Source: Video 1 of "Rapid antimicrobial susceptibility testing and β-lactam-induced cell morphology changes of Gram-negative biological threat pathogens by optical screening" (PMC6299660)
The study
The authors test an automated optical screening instrument (oCelloScope) as a way to do antimicrobial susceptibility testing on Yersinia pestis, Burkholderia pseudomallei and Burkholderia mallei. Bacteria are imaged over time in broth in 96-well flat-bottom plates, with or without antibiotics.

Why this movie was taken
It is a no-drug example for Y. pestis. The strain is Angola, a wild-type member of the pestoides group, in cation-adjusted Mueller Hinton broth with TES at 35 °C. Right panel: label-free greyscale image of one well; there is no fluorescent marker. Left panel: the instrument's plot for that well (G1) against elapsed time (hh:mm). The plotted value, SESA normalized, comes from an algorithm that picks out bacteria by contrast against the background and sums their surface area. Y. pestis runs lasted 18 h. The methods say a reading every 20 min, but the plotted points look closer to 10 min apart. No scale bar is shown.

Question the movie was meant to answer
What do the cells of this strain look like, and how do their arrangement and the measured surface area behave over time, in broth without antibiotic?

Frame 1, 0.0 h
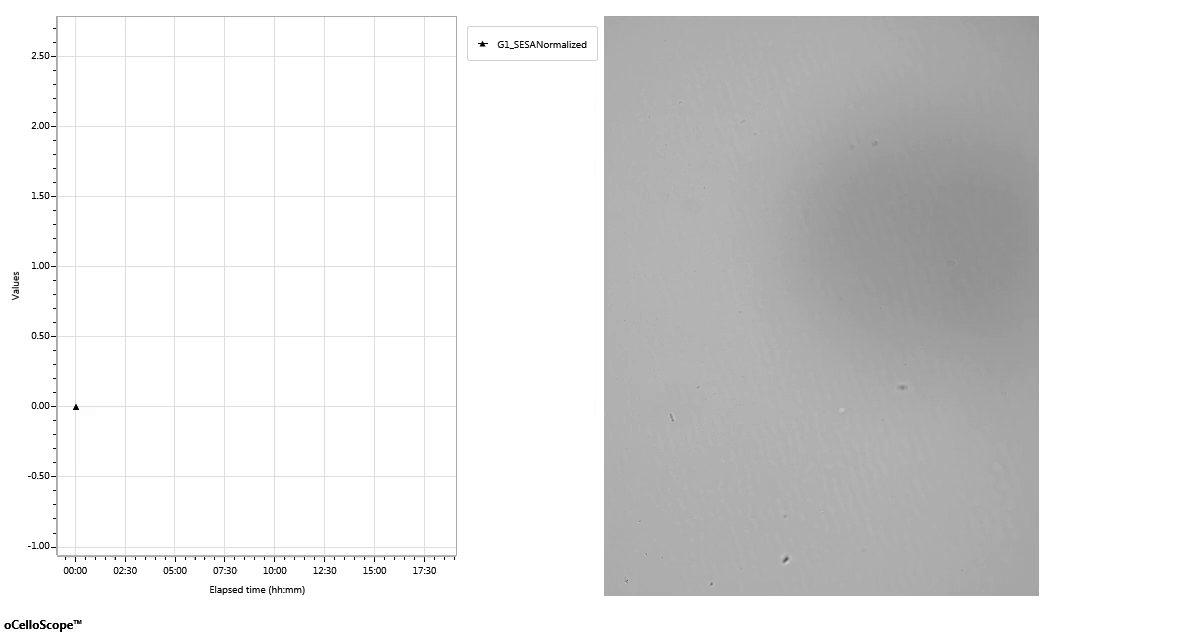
The system is a small founding population of *Yersinia pestis* Angola suspended in drug-free broth. *Y. pestis* is a Gram-negative short rod that takes up nutrients, elongates and divides across its middle. It is known to be non-motile, so daughters move apart only by separating their envelopes and then drifting or settling; if separation lags, they stay joined as chains or clumps. It also grows slowly for an enterobacterium, and 35 °C is above its usual optimum near 28 °C. The cation-adjusted medium supplies calcium and magnesium, and TES buffers the pH. With no antibiotic blocking wall synthesis, translation or DNA replication, the well should reveal the strain's own growth rate, shape and arrangement, the reference against which drug effects are judged.

At the start the population is very sparse: only scattered small specks interrupt the broth, with one short, thin, rod-like object among them. Some are probably single cells or pairs, but without a scale bar or any sign of growth they can't be told from debris. The broad shadow is probably uneven illumination rather than a bacterial mass. The surface-area value of zero is a normalized baseline, so it doesn't mean cells are absent, and one time point can't show whether they are in lag phase.

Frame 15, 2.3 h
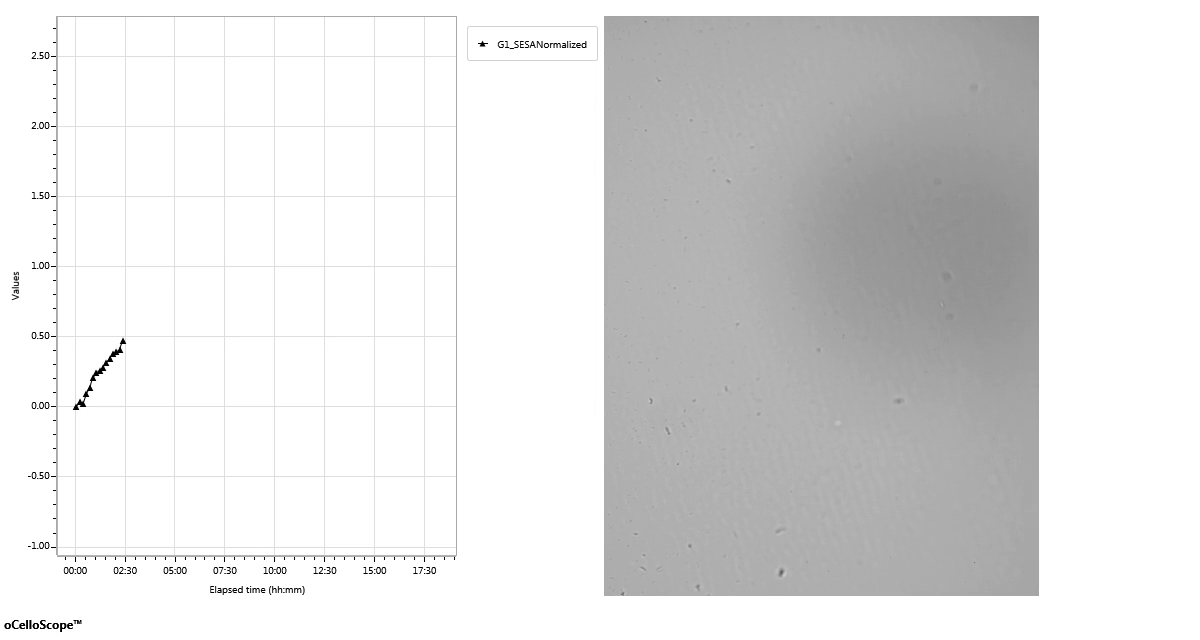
Non-motile *Y. pestis* cells are sinking onto the imaged layer, and some that land begin to enlarge. At about 0.5 h a small body appears abruptly near the rod-like object and stays put, as settling would produce. By 2.3 h it has grown in place into a short curve, with nearly twice its first area, and a neighbour that lands soon afterward enlarges similarly. The rod-like object keeps its length, so it is probably debris or a cell that is not growing. In the best-focused part of the well, detectable bodies rise from roughly 15 to about 90, yet the population is still sparse and shows no obvious chains or clumps.

Surface area hardly moves for the first 20 min or so, climbs quickly to 0.24 by about 1 h, then rises more slowly, at about 0.17 per hour, to 0.47. Arriving cells, or cells coming into focus, probably contribute to the early burst. Enlargement in place means some cells are already gaining biomass, so any lag is short. The plot's scale is not stated, so the curve alone gives no growth rate, and no septum or division is resolved.

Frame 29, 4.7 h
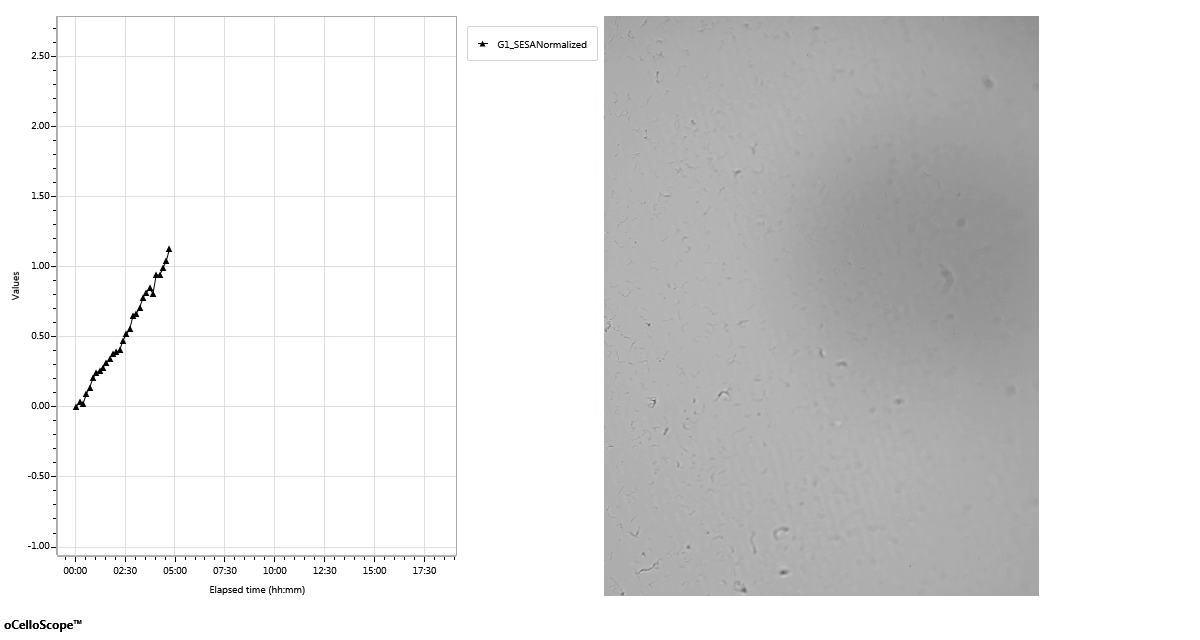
The *Y. pestis* population is growing, and some daughter cells seem to stay attached after division. Several bodies already present at 2.3 h have become longer, bent threads or small curved clusters at nearly the same spot; the curved body that landed near 0.5 h has more than doubled its area again. Settling can add cells, but it doesn't readily explain bodies lengthening in place. The rod-like object still has not lengthened, which supports reading it as debris or a non-growing cell. The bends suggest short chains hinged at division sites, probably because envelope separation lags behind septation. Septa are not resolved, so single elongated cells remain possible.

Surface area rises from about 0.47 to 1.13, at about 0.26 per hour, faster than over the preceding hour; the brief dip near 3.8 h is measurement scatter. Over the same interval the area visibly covered by cells in the best-focused part of the well grows about fivefold. A rise of 0.66 matches that if the plotted value is a base-10 logarithm, so the near-straight climb probably means exponential growth, with area doubling roughly every 1.2 h.

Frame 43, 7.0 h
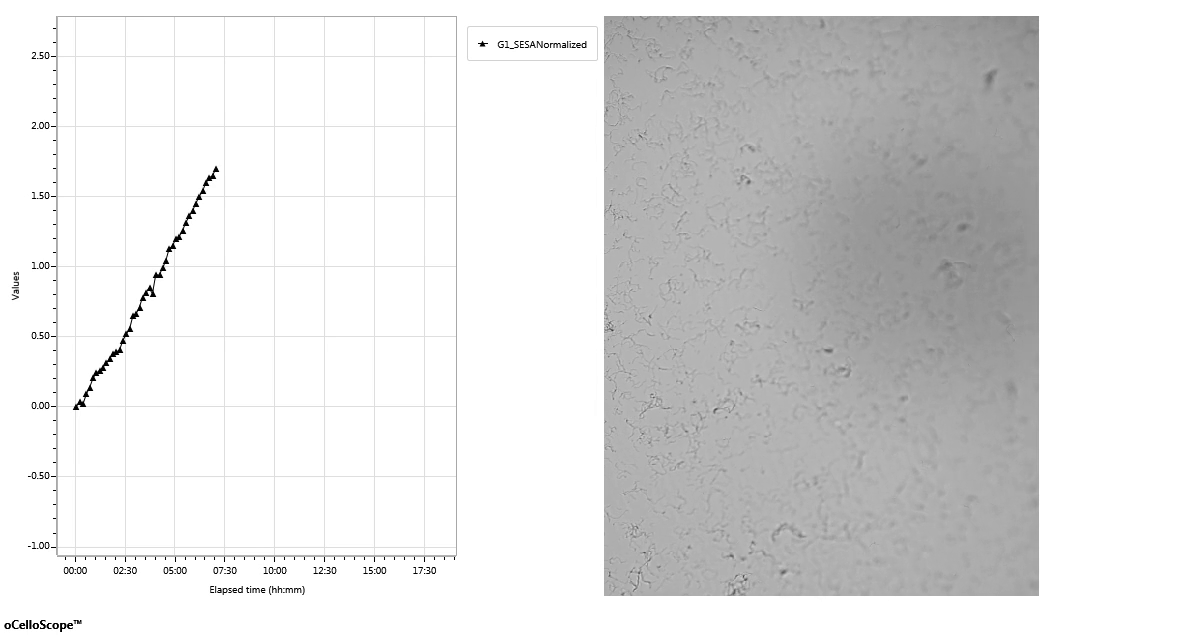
The *Y. pestis* population is in sustained growth, and most new cells appear to stay joined rather than disperse. The short rods and bent threads of 4.7 h have become longer, kinked chains across much of the well. Several earlier clusters have grown ragged outgrowths while holding their positions, although their loops and arms bend and swing from one reading to the next. That is expected if non-motile daughters remain attached and growth pushes the chain into new bends. *Y. pestis* isn't known to branch, so apparent forks are probably chains folding, crossing or touching. Individual septa are still unresolved, so some filamentation can't be excluded.

Surface area climbs almost straight from 1.13 to about 1.70, still at about 0.26 per hour, with no sign of a plateau, so nutrients are probably not yet limiting. Visible coverage grows about fourfold, again close to what a base-10 logarithmic scale would give for this rise. The population therefore probably keeps doubling its area about every 1.2 h, as fast as before.

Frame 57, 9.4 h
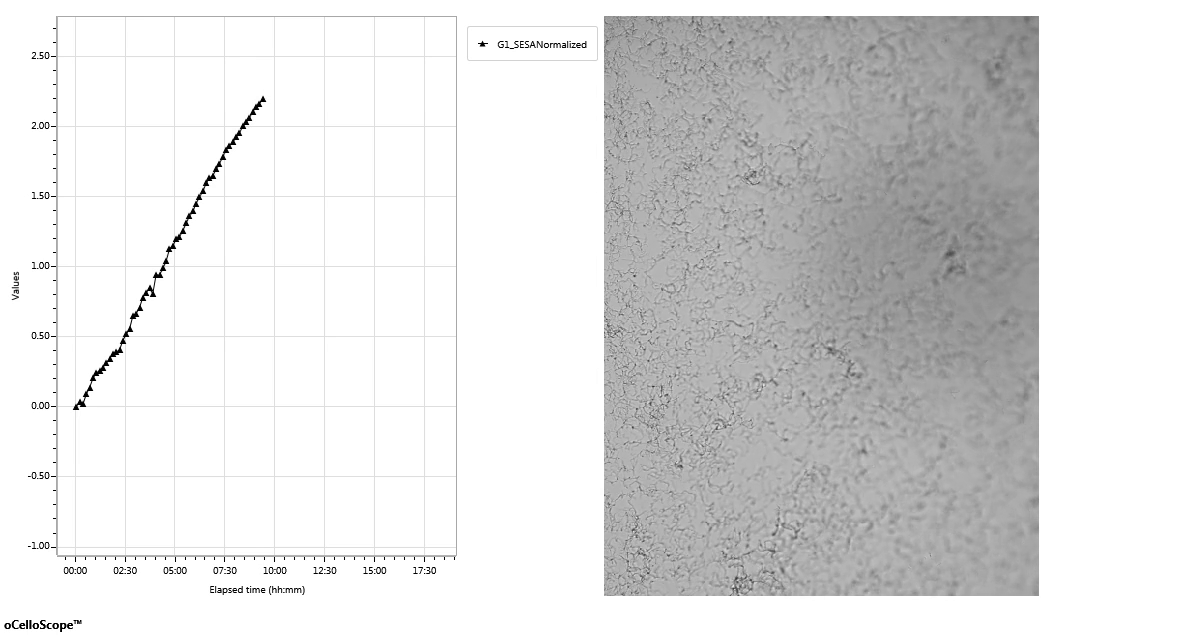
The *Y. pestis* population keeps growing, and its chains are now meeting and crossing to form a nearly continuous mesh. The kinked chains of 7.0 h have lengthened and filled much of the open broth between them. Several old clusters have thickened or extended into ragged arcs without moving away, which fits non-motile daughters staying attached where each lineage settled. Within the mesh the chains themselves keep shifting, so that little of the fine pattern survives an hour. Links between neighbouring chains are probably contact or overlap, perhaps helped by sticky envelopes; this view can't separate those. Septa remain unresolved.

Surface area rises from 1.70 to about 2.20, but its slope eases from about 0.26 per hour before 7 h to 0.23 and then 0.20. The image also begins to darken, passing about 3% less light than at the start. That light loss grows faster than the measured area, which suggests biomass is still rising quickly while crossing and stacked chains hide area. Slower division as nutrients fall can't be excluded, but there is no plateau and no sign yet of stationary phase.

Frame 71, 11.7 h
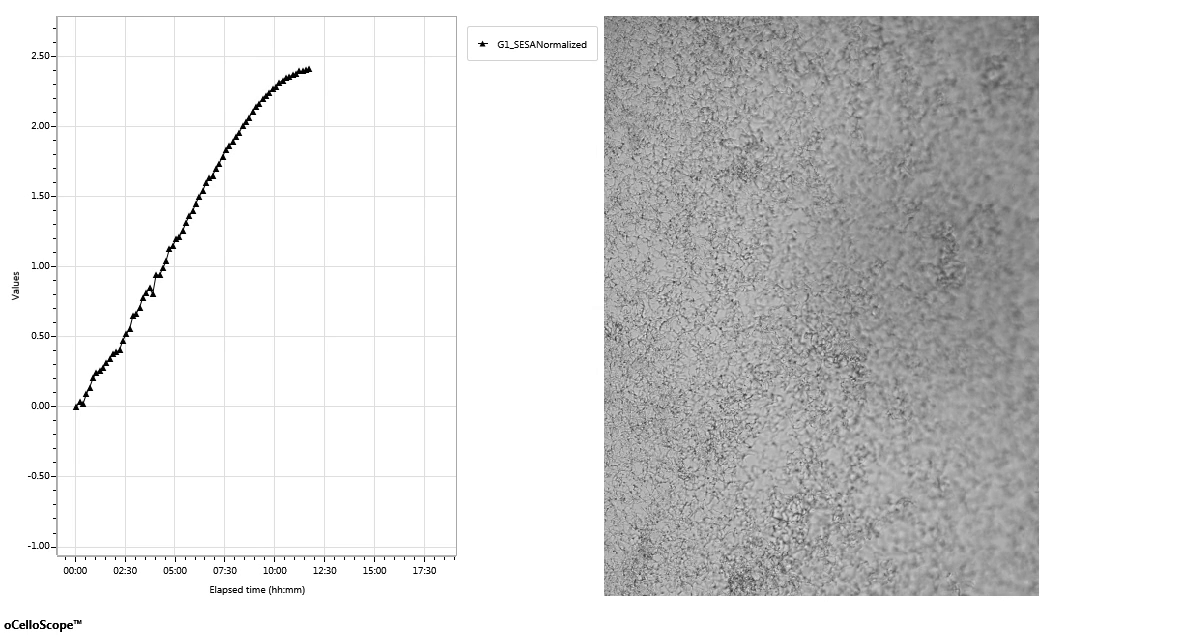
The *Y. pestis* population is still adding cells, but it is running out of open space in the imaged layer. The mesh of 9.4 h has closed to a near-continuous carpet, with only small pockets of clear broth between chains. Old clusters stay put while thickening: the bent, ragged arc beside the shaded area has broadened into a dense patch, as expected if attached daughters keep dividing and fold or pile onto one another. Individual chains are now hard to trace, so how many cells remain joined can't be judged.

Surface area rises only from 2.20 to about 2.41, its slope falling to roughly 0.05 per hour by the end. Growth has not stopped with it: the well darkens fastest in this interval, its light loss rising from about 3% to 8% of the starting brightness. Light loss tracks cells throughout the depth of the well, so the flattening area curve mostly reflects overlap and crowding, which leave little new area to detect. Light loss nevertheless multiplies less than it did between 7.0 and 9.4 h, so division is probably slowing too, perhaps from nutrient depletion or waste.

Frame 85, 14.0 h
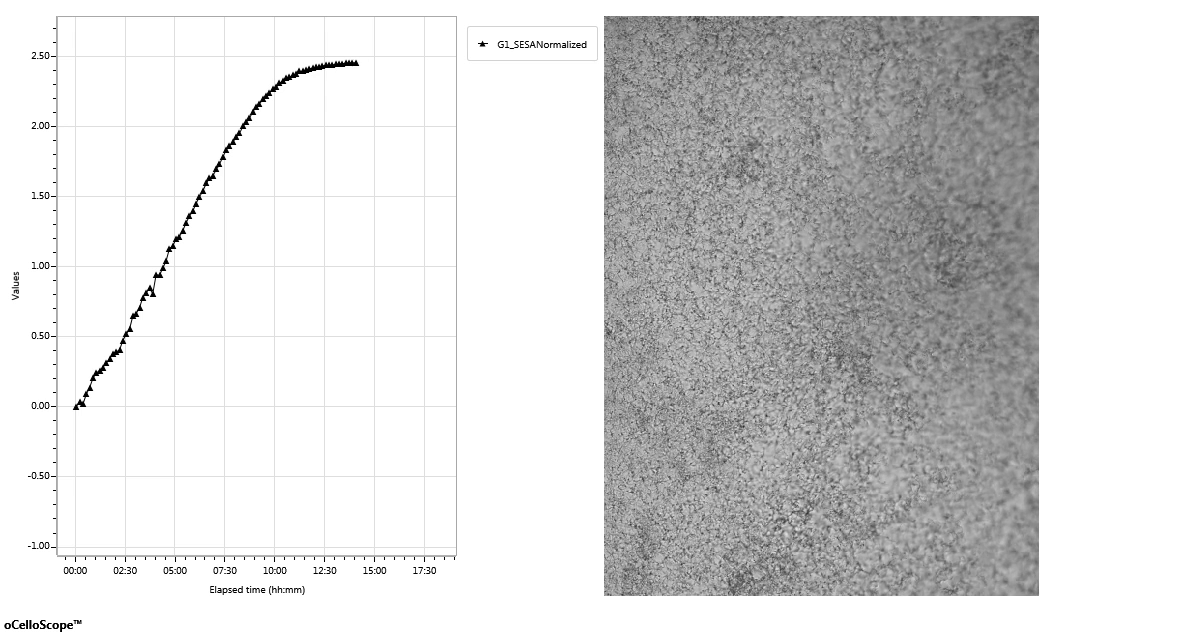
The *Y. pestis* population reaches a plateau in detectable area, but biomass in the well is still increasing. The small clear pockets left at 11.7 h mostly fill in, and the mesh becomes a granular carpet whose cells stop shifting: by 14 h the fine pattern largely persists from one hour to the next, whereas at 11.7 h little of it did. Dense patches stay in place while their edges blend into the surrounding growth, as expected if non-motile cells fill the gaps between settled lineages and then jam together. Where focus is sharpest the grain gets no finer, so there is no sign of chains breaking into shorter units.

Surface area creeps from 2.41 to about 2.46, its slope falling to roughly 0.01 per hour, because saturated coverage now limits the reading. Meanwhile the well keeps darkening, its light loss rising from about 8% to 13% of the starting brightness. Cells are therefore probably still accumulating in overlapping layers or in the broth above. That increase is much slower than doubling every hour or so, which fits falling nutrients or building waste, so the culture is slowing rather than arrested.

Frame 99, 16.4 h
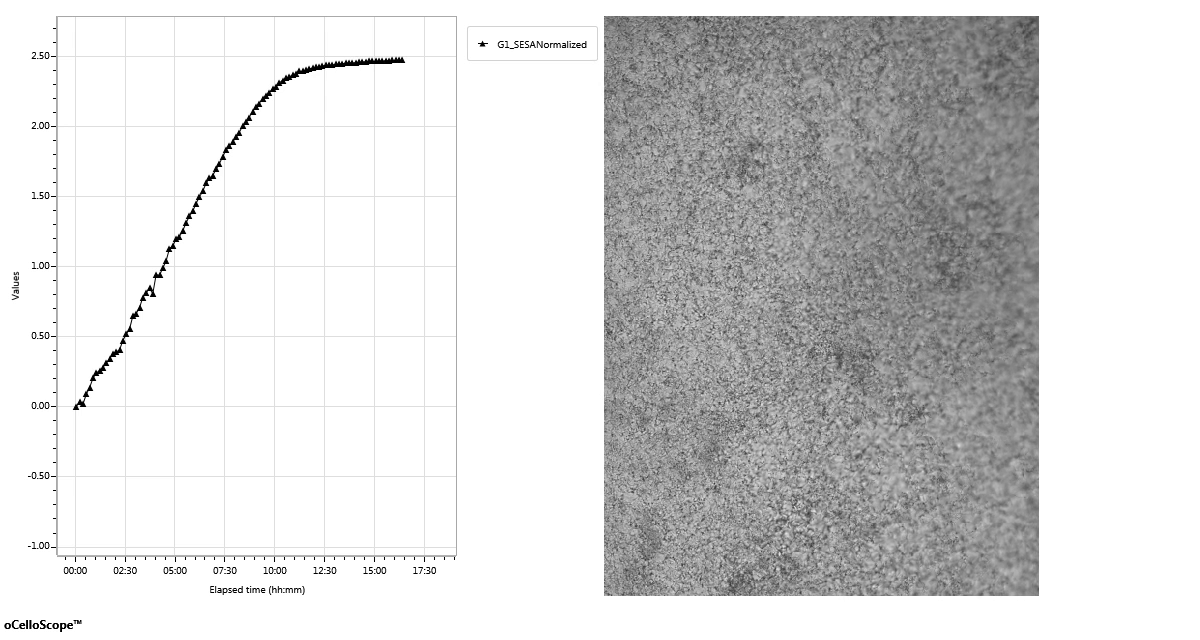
The *Y. pestis* population holds as a packed carpet whose arrangement barely changes, yet it goes on gaining material. Dense patches stay where they were, and several, including the central one, darken further relative to their surroundings, probably through continued local piling or slow settling of these non-motile cells. Grain in the best-focused area stays the same, and single cells can't be resolved well enough to show division, shortening or chain separation.

Surface area creeps from about 2.46 to 2.48, under 0.01 per hour. With almost no open space left, this small gain says little about total biomass. The whole field keeps darkening, including the brightest spaces between cells, and light loss rises from about 13% to 16% of the starting brightness. Settling alone should not dim the whole field, since cells already in the light path would merely change depth, so slow growth above or within the carpet is the simpler reading; a change in how ageing cells scatter light could contribute. The culture is therefore probably approaching stationary phase, not clearly in it. Neither clearing of the carpet nor a falling curve appears, so there is no sign of widespread lysis or dispersal.

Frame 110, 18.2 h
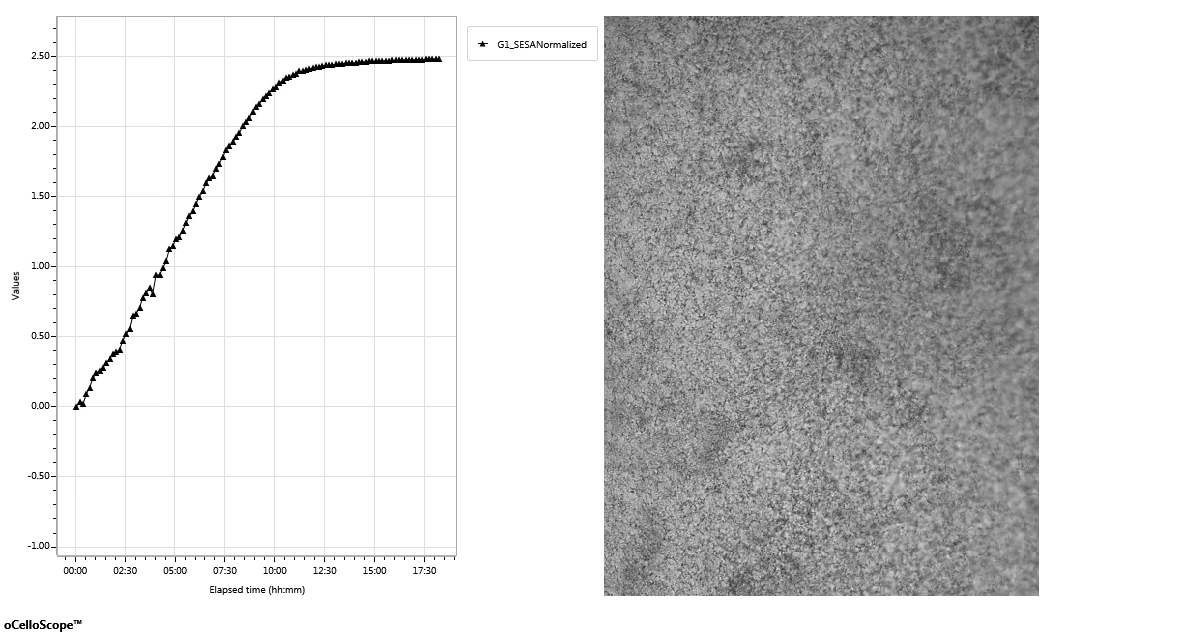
The *Y. pestis* carpet stays locked in place over this last interval, but the well is still losing light. Dense patches keep their positions, and the fine pattern is the most stable of the run. Surface area stays at about 2.48, gaining less than 0.01, while light loss rises from about 16% to 18-19% of the starting brightness, nearly as fast per hour as between 14 and 16 h. With coverage saturated, slow growth therefore probably continues in layers the area measurement can't count, although changed light scattering by ageing cells is also possible. Full stationary phase is not shown, and nothing clears or falls to suggest widespread lysis or dispersal.

Across the run, sparse small bodies became kinked chains, then a mesh, then a carpet, so 0 to 10 h tells more about growth than the plateau does. Visible coverage scales with the plotted value as a base-10 logarithm would, so the steady slope of about 0.26 per hour means area doubled roughly every 1.2 h. In other work, *Y. pestis* doubled in about 110 min in plain blood culture and 45 min with added calcium and iron (PMC8874391). Septa were never resolved, so attached daughters remain the likely, not proven, basis of the chains.

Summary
Non-motile *Y. pestis* cells take up nutrients, elongate and divide, and where daughters do not separate, growth builds chains in place. At 0 h the well held only scattered specks and one rod-like body, which never lengthened and was probably debris or a non-growing cell. Within 2.3 h bodies were landing and enlarging where they lay. By 4.7 h short rods, bent threads and small clusters were present. Threads lengthened into kinked chains by 7 h, and by 9.4 h these met in a nearly continuous mesh. The mesh closed by 11.7 h and was a granular, locked carpet by 14 h, with dense patches persisting to the end.

Surface area rose at a steady 0.26 per hour from about 2.3 h to 7 h, eased to 2.20 at 9.4 h, bent over between 10 and 12 h, and levelled near 2.48. Visible coverage fits a base-10 logarithmic scale, giving an area doubling time of roughly 1.2 h. The well began darkening after about 7 h, fastest near 10 to 11.5 h, and was still darkening at 18.2 h, having lost 18-19% of its light. The area plateau is therefore mainly a filled imaging layer, with growth slowing but probably not stopped. No widespread lysis or dispersal appeared.

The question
The movie answers it partly. Without antibiotic, Angola cells appear as short rods that become bent, chain-like threads (4.7 to 7.0 h), then a mesh (9.4 h) and a packed carpet (14.0 to 18.2 h). The arrangement at population level and the course of surface area are clear: a rise without a long lag, easing after about 7 h, and a plateau from about 12 to 13 h. Single-cell form is less clear. Septa are not resolved and there is no scale bar, so attached daughters cannot be separated from elongated cells. The plateau does not mark the end of growth, and one well gives no measure of variability.

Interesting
1. Chain-like growth occurs without drug (4.7 to 9.4 h). Daughter separation may lag behind septation, which matters because drug-induced filaments could look similar. In another wild-type strain clumps were usual, and chains appeared when the cell-separation protein NlpD was missing (PMC2736372). I am fairly confident of the threads, less of their cause. Membrane and DNA staining at higher magnification would show septa and nucleoids.

2. Clusters thicken where they sit, and patches last to 18.2 h, though chains between them shift until about 12 h. Lineages may be held by adhesion or simply stay settled because they cannot swim. In other work the surface protein Ail drives autoaggregation at 28 and 37 °C (PMC3417512), but another study saw no autoagglutination in its *Y. pestis* cultures (PMC3335626). I am confident of the persistence, unsure of adhesion. Gentle flow, an *ail* mutant or mixed fluorescent strains would test it.

3. The well keeps darkening for hours after surface area levels. Cells probably accumulate in layers the area measurement cannot count, though ageing cells may scatter light differently. In the same study's drug-free *B. pseudomallei* well, area also levels while the image darkens strongly. I am confident of the darkening, less that it is all growth. Viable counts at 12, 15 and 18 h would test it.

4. Growth continues for hours at 35 °C. In other work, *Y. pestis* carrying the virulence plasmid pCD1 needs about 2.5 mM calcium at 37 °C (PMC8508112), and standard cation-adjusted broth has less. Either restriction is weak here or it contributes to the later slowing. This is speculative. Compare added calcium and a plasmid-cured strain, with viable counts.

